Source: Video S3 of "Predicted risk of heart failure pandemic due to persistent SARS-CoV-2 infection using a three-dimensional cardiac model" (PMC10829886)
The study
The authors build cardiac microtissues from human iPS cells (line 201B6), containing cardiomyocytes, vascular endothelial cells and vascular mural cells, infect them with SARS-CoV-2, keep them in rocking culture, and test how they respond to low oxygen as a mimic of ischemic heart disease.

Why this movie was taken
It shows pulsating microtissue from the SARS-CoV-2 persistent infection model before and after hypoxia-reperfusion (18 h at <0.1% oxygen, then 48 h at normal oxygen). It appears to be transmitted-light microscopy with no fluorescent marker; tissue motion is the readout. The first and last frames show different fields, so the before and after clips probably play in sequence, but this is not labelled. No clock or scale bar is visible in those frames, and playback speed is not stated.

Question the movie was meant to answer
Does the beating of infected microtissue, in frequency or in extent of motion, differ before and after hypoxia-reperfusion, and if so how?

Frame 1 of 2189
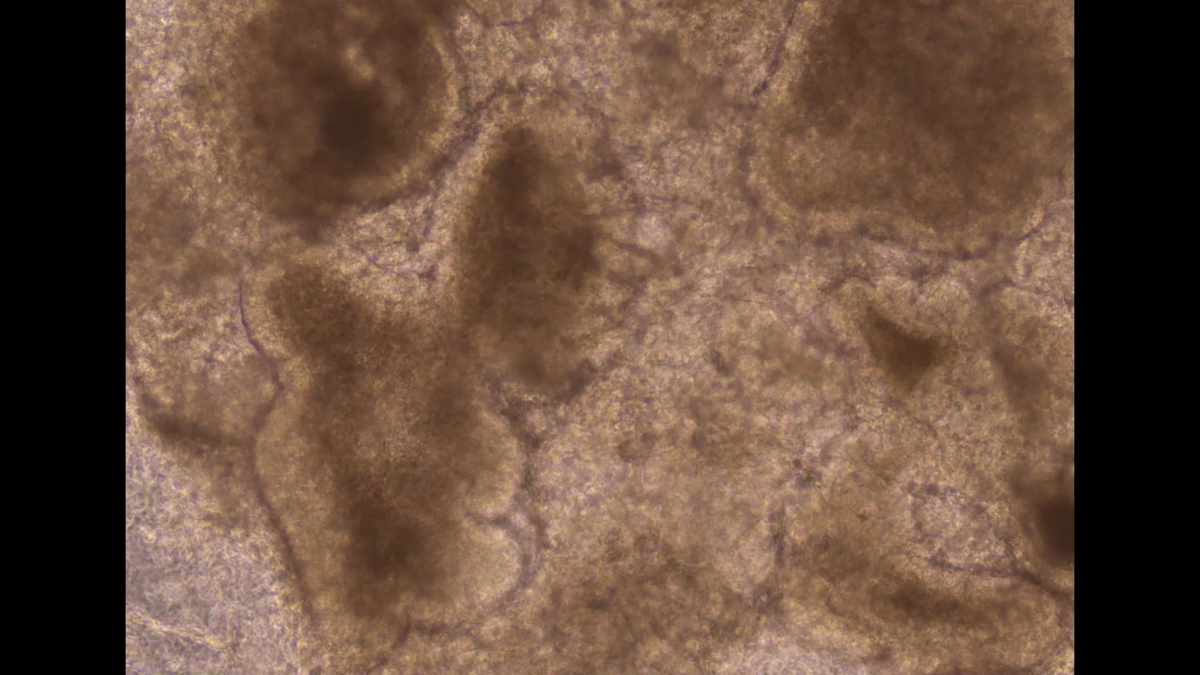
This tissue is a small piece of engineered human heart: iPS-derived cardiomyocytes supply the force, and endothelial and mural cells form the supporting vascular component. In such tissues, cardiomyocytes fire spontaneously, gap junctions pass the action potential between neighbours, and each depolarization releases calcium that drives sarcomere shortening. Motion therefore reports both electrical coupling and contractile strength, though a stiff or tethered region may contract while moving little.

SARS-CoV-2 can infect human cardiomyocytes through ACE2, and the model asks whether lingering infection leaves them less able to withstand oxygen loss. Hypoxia starves the mitochondria that make most of the ATP for contraction and calcium pumping; reoxygenation may restore beating or add oxidative and calcium-overload injury.

Here, probably before hypoxia, the tissue is a continuous but uneven sheet. Cells have piled into dense mounds that block transmitted light, joined by thinner, granular tissue, with dark seams along several mound borders that are probably folds or compacted cell strands. This continuity could let a beat spread between mounds, but a single still shows neither beating nor its phase. Without markers, it also cannot separate the three cell types or reveal which cells carry virus.

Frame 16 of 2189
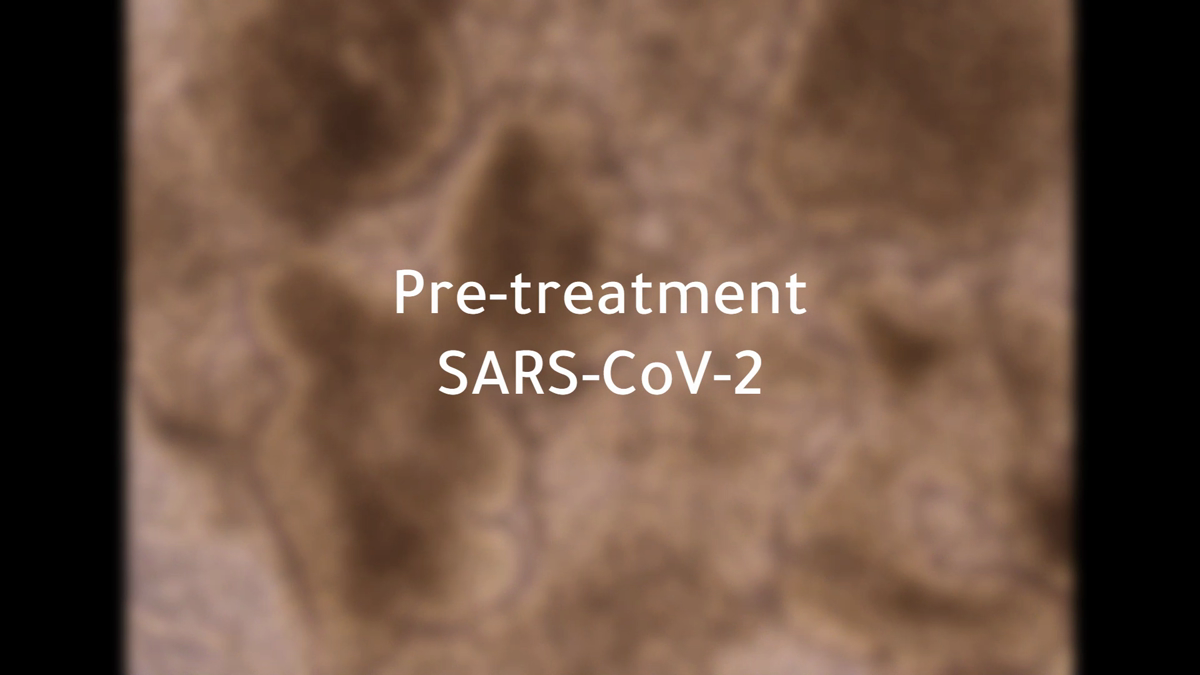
The caption identifies this as SARS-CoV-2-infected tissue before treatment, so the earlier guess that it had not yet undergone hypoxia was right. The mounds and seams keep their positions and outlines, and the tissue shows no contraction that can be followed here. The loss of cellular detail is a title blur, not swelling or breakdown of the tissue. Stillness over so short an interval does not show that beating has stopped: the cardiomyocytes could be in the relaxed phase between beats, or the picture may be frozen behind the title.

The infected tissue still forms a connected sheet at this baseline, so infection has not broken up this field. That fits a persistent infection many cells survive, but intact structure does not establish normal function: virus could still disturb calcium handling, sarcomeres or mitochondria without loosening the tissue. The beats that follow must supply the reference for judging hypoxia-reperfusion, and the infection's own effect needs the uninfected movie.

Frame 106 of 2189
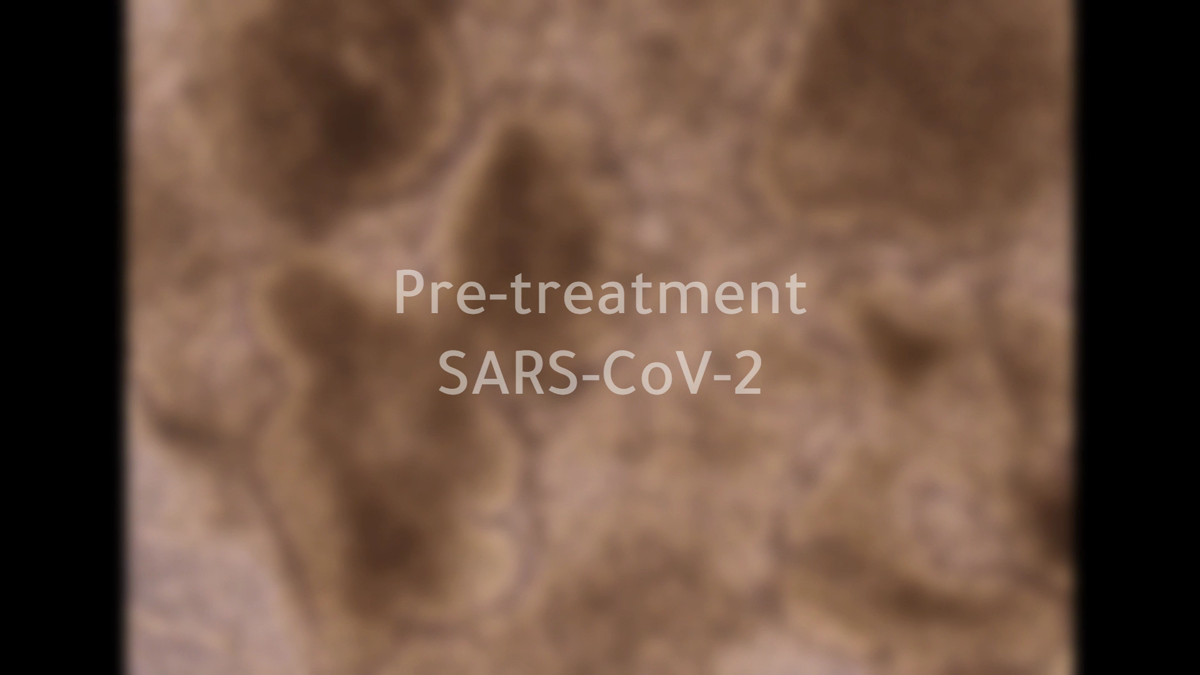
The infected tissue shows no contraction that can be resolved over this interval. The mounds, the seams between them and the small dense cluster beside the thinner tissue all stay in place, with no repeated inward pull and recoil. Only the title is fading.

This is not evidence of arrest. The blurred picture may be a frozen still, and blur would also hide small displacements. If the picture is live and plays near normal video rate, the stretch would last a few seconds, long enough in many iPS-derived cardiac tissues for at least one beat. That would point to slow, weak or locally absent beating, but the playback speed is unknown and a brief twitch could fall between the sampled moments. Neither beat frequency nor extent of motion can yet be assigned to the pre-hypoxia baseline.

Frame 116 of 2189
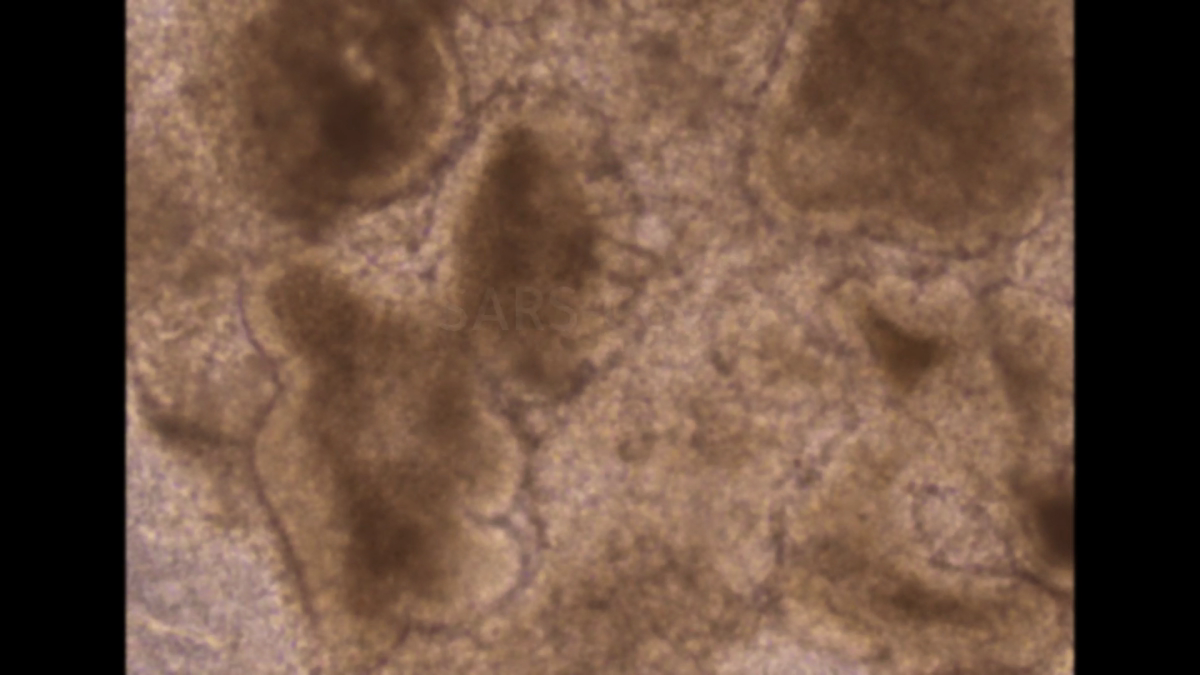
The infected tissue shows no beat that can be followed here: the mounds, seams and small dense cluster hold their positions while the title blur clears. The returning granular texture is restored detail, not a change in the cells.

The clearer view does show how the tissue is mechanically joined. Fine strands run from the flank of the central spindle-shaped mound into the thinner tissue beside it, and dark, wavy seams follow the borders of several mounds. The strands are probably stretched cells, matrix fibres or wrinkles raised by tension from the mound; without markers they cannot be assigned to mural cells, endothelium or cardiomyocytes. If they bear load, a contracting mound should tug on them, making this border a sensitive place to look for weak beats. They record sustained tension at most, since resting cells also pull on their surroundings, so they are not themselves evidence of beating.

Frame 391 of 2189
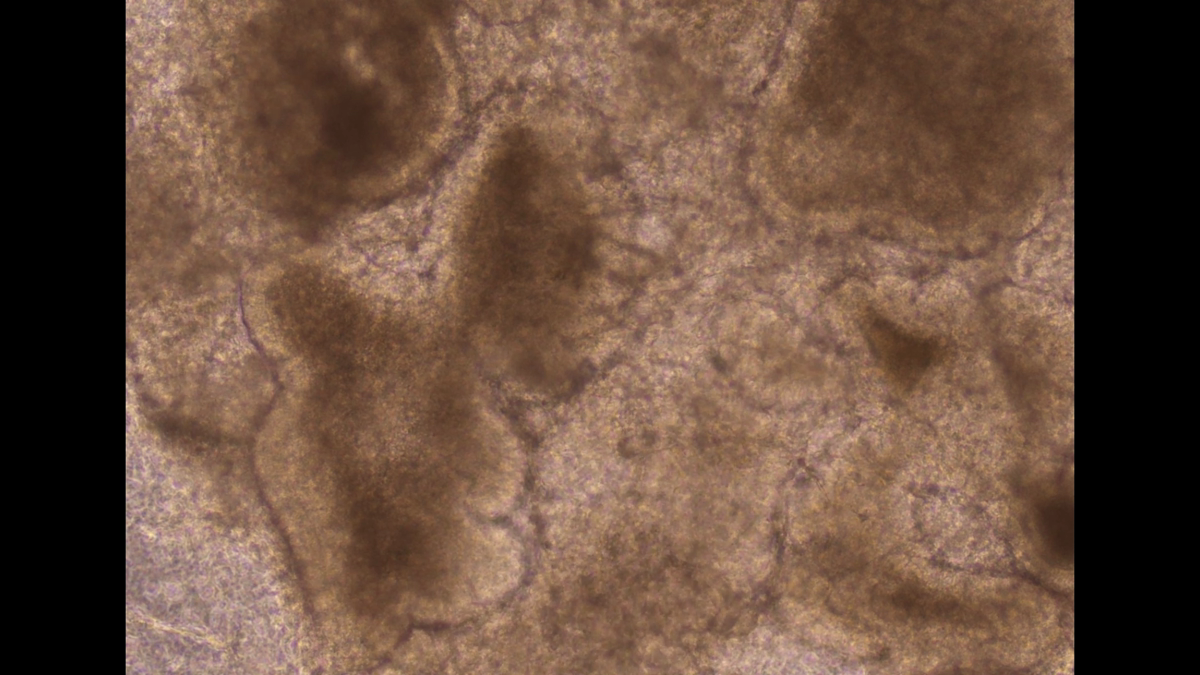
The infected tissue beats once in full during this interval and is starting a second beat now. The first contraction begins just after frame 217, peaks near 230 and has let go by about 253: the thinner tissue beside the lobed mound loses its mottling, a curved fold rises within it, and the same pattern reverses. Such a quick pull and elastic recoil fits cardiomyocytes firing, releasing calcium, shortening and then pumping the calcium back into stores.

The tissue then rests in one configuration for about 130 frames. Just after frame 385 it starts to deform again, and by the current frame seams near the lobed mound look sharper while the thinner tissue is smoothing. The two onsets lie about 168 frames apart, the first usable beat interval. The return to rest after the first pull argues against refocusing. Which cells fire first cannot be told from a transmitted-light view, and one interval does not yet show whether the rhythm is regular.

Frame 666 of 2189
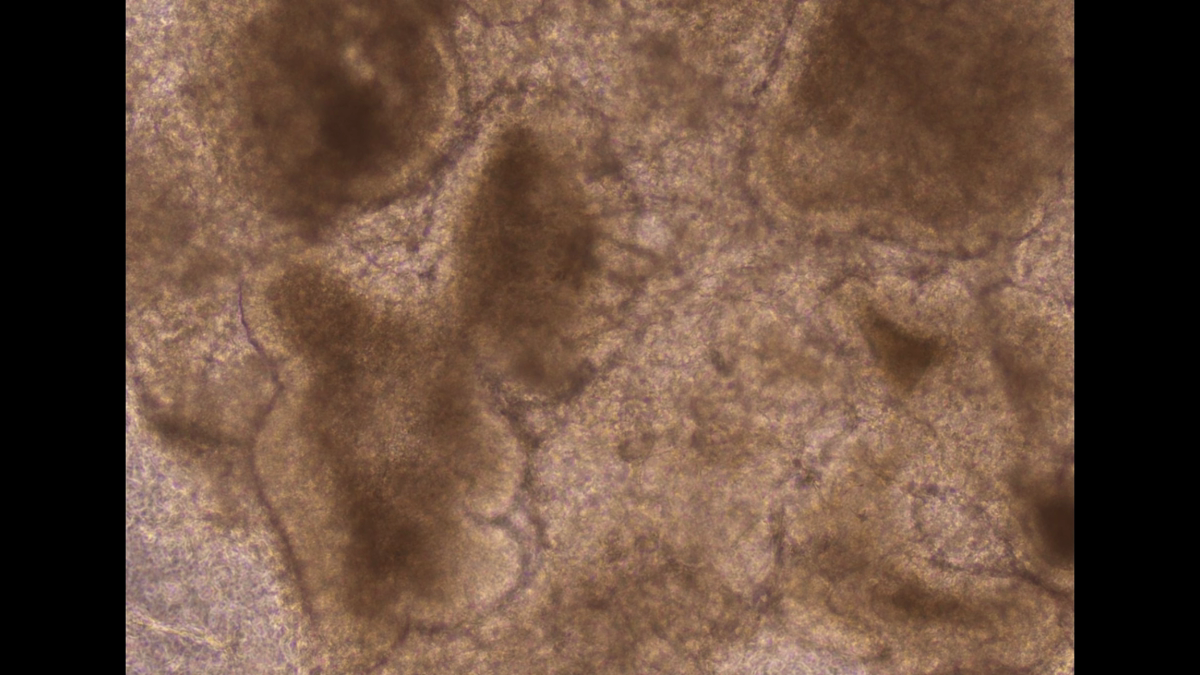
The infected tissue is beating before hypoxia. The contraction under way in the last note peaks near frame 401 and has relaxed by about 421. A second one begins just after 557, peaks near 571 and is over by about 589, reaching the same size as the two before it. Onsets have come about 168 and 172 frames apart, so the rhythm so far is slow in frames and steady.

The denser granular tissue beside the lobed mound's foot moves first and farthest, by about 0.4% of the field width. The thin patch follows with about two-thirds of that excursion, and the spindle-shaped and lobed mounds with less than half. The small dense cluster and the mound beyond it reach their peak roughly four frames or more later. This order could be the action potential spreading through coupled cardiomyocytes, or distant tissue being dragged after the first has shortened. Most of the pull is sideways, though loss of mottling suggests some tilt or lift as well. Between beats the tissue returns to the same resting form, so relaxation looks complete.

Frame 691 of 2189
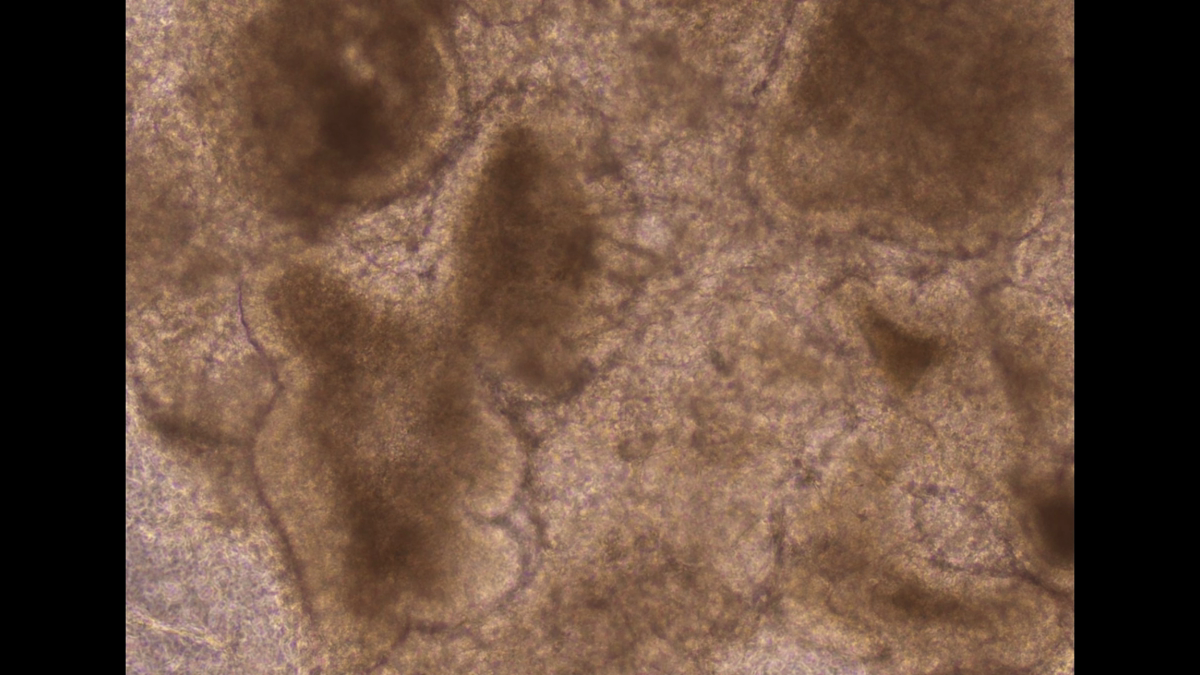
The infected tissue spends most of this interval between beats, and its next contraction is just getting under way at the end. The seams around the lobed mound, the strands beside the spindle-shaped mound and the mottled thinner tissue hold their resting configuration until about frame 681. A weak, slow shift then builds, largest in the granular tissue beside the lobed mound's foot, still far below a full excursion by the current frame.

In resting cardiomyocytes, calcium has been pumped back into stores while pacemaker currents slowly bring spontaneously active cells toward threshold. That is known physiology, not something transmitted light reveals here.

This beat is early: it starts about 130 frames after the previous onset, against 168 and 172 for the two intervals before. The pacemaking cells may have reached threshold sooner, or another site may have fired first. The same granular tissue still leads, which gives no support to a new starting point but does not exclude one.

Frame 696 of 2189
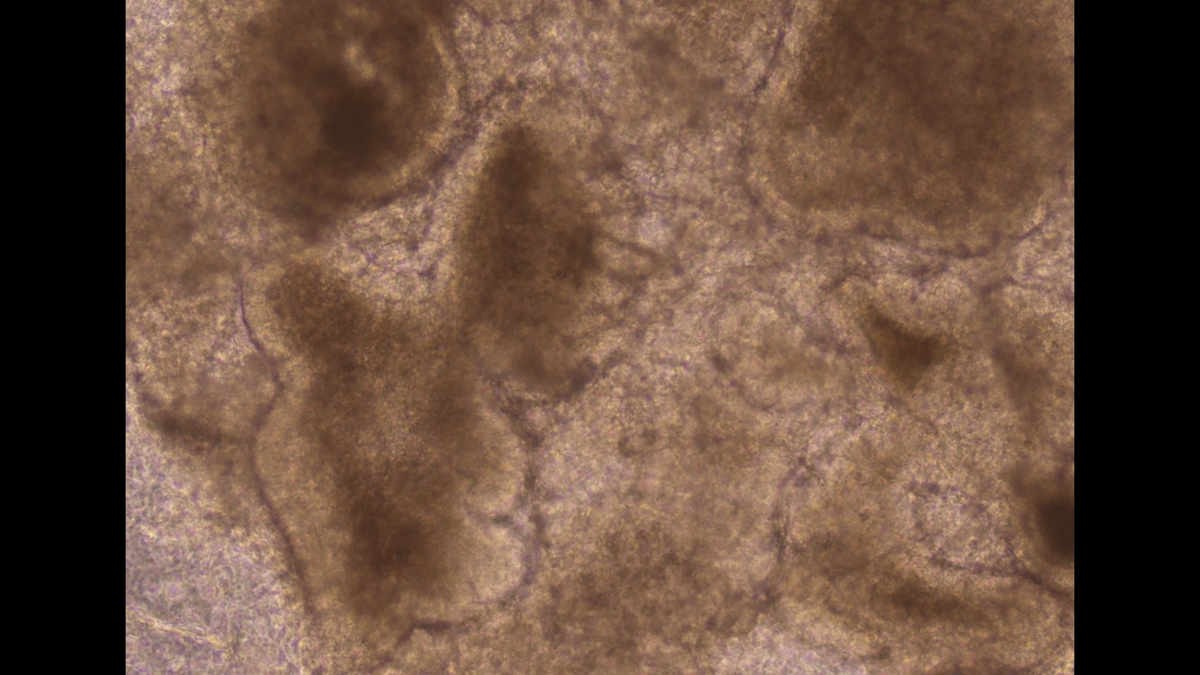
The infected tissue is now contracting: the weak shift of the last note has become a fast pull. The granular tissue beside the lobed mound's foot leads, already displaced when other regions have barely begun, and within about four frames the pull has spread across the field. The thinner tissue loses its mottling, curved folds appear within it, and the seam along its far edge sharpens. The spindle-shaped and lobed mounds and the large mound beyond the cluster are also shifting, by less than the thin patch, so the mounds are slower or stiffer rather than still.

Such a fast onset suits electrically triggered calcium release and sarcomere shortening; slow crawling or swelling would not normally act this quickly at ordinary playback speed. The leading tissue probably contracts itself, because neighbouring points in it converge, while the thin patch may shorten or be tugged. A motion trace cannot separate electrical spread from mechanical drag. Recoil has not yet been seen in this beat.

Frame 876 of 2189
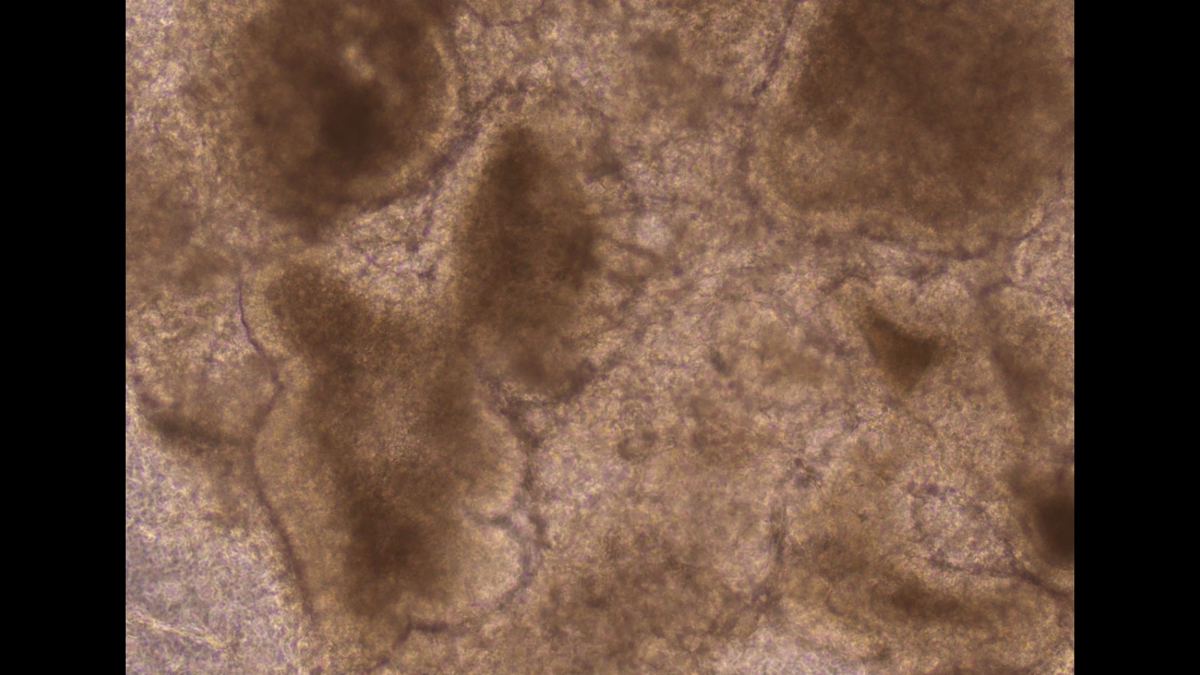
The infected tissue has completed that beat and rested, and the next is just beginning. The pull peaks near frame 701 and is essentially released by about 725, so the whole excursion takes some 36 frames, with about 14 spent above half its peak. The thinner tissue regains its mottling, the curved folds flatten and the far seam softens again.

Relaxation this complete suggests that these cardiomyocytes, before hypoxia, still clear calcium well enough to release their sarcomeres, with stretched matrix and neighbouring cells probably helping to restore shape. The tissue then rests for nearly 150 frames without a smaller twitch in between, so no beat is being missed.

Around frame 873 the granular tissue beside the lobed mound's foot begins to move, and the faint smoothing in the current frame belongs to this new beat. Its onset comes about 184 frames after the last one, the longest interval so far and following the shortest. An early beat followed by a near-normal wait fits a pacemaker that was reset, but one case cannot establish it.

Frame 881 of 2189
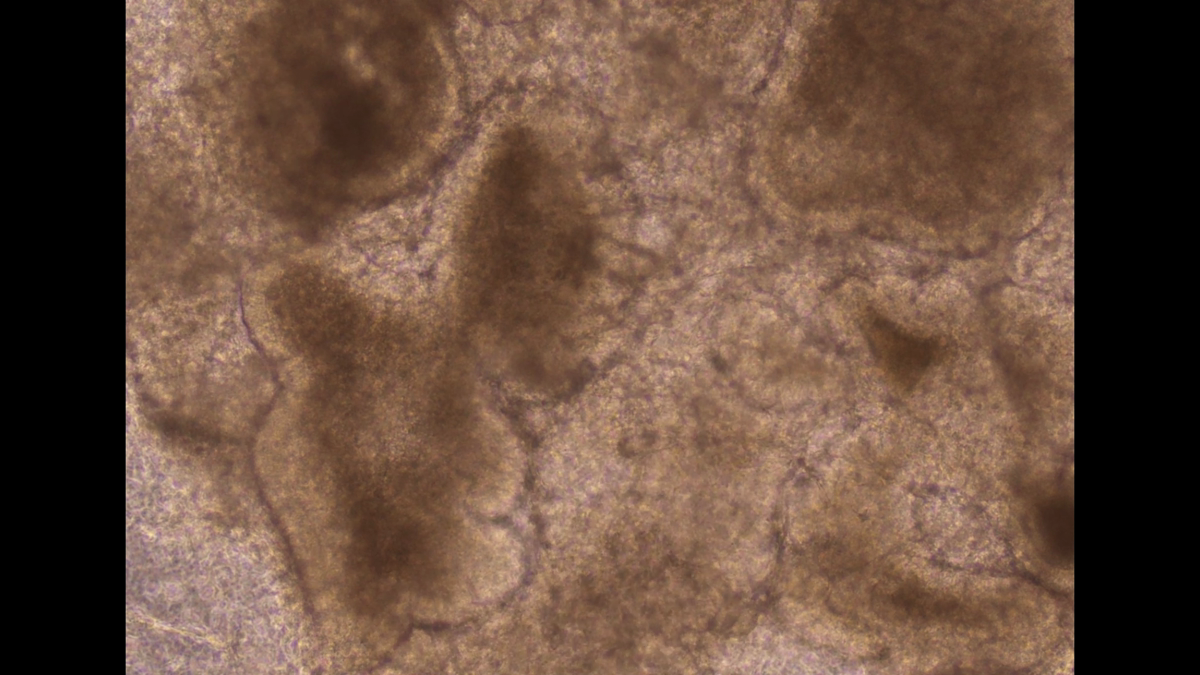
The infected tissue is contracting again, continuing the beat whose start showed in the last note. Within five frames the pull grows strongly: a curved fold appears in the thinner tissue between the lobed mound and the small dense cluster, and the strand along that tissue's far edge darkens and sharpens. The granular tissue beside the lobed mound's foot is already near its full excursion, the thin patch and the lobed mound are about two-thirds of the way, and the cluster and the large mound beyond it have only begun.

The order matches the earlier beats. Such a repeatable pattern suggests that each activation starts or is strongest at one place and loads the tissue along the same path, set by where cardiomyocytes shorten and where the sheet is anchored. Electrical spread through gap junctions and mechanical tugging would both give a lag toward the far side, so the sequence does not by itself show conduction. Relaxation has not yet been seen.

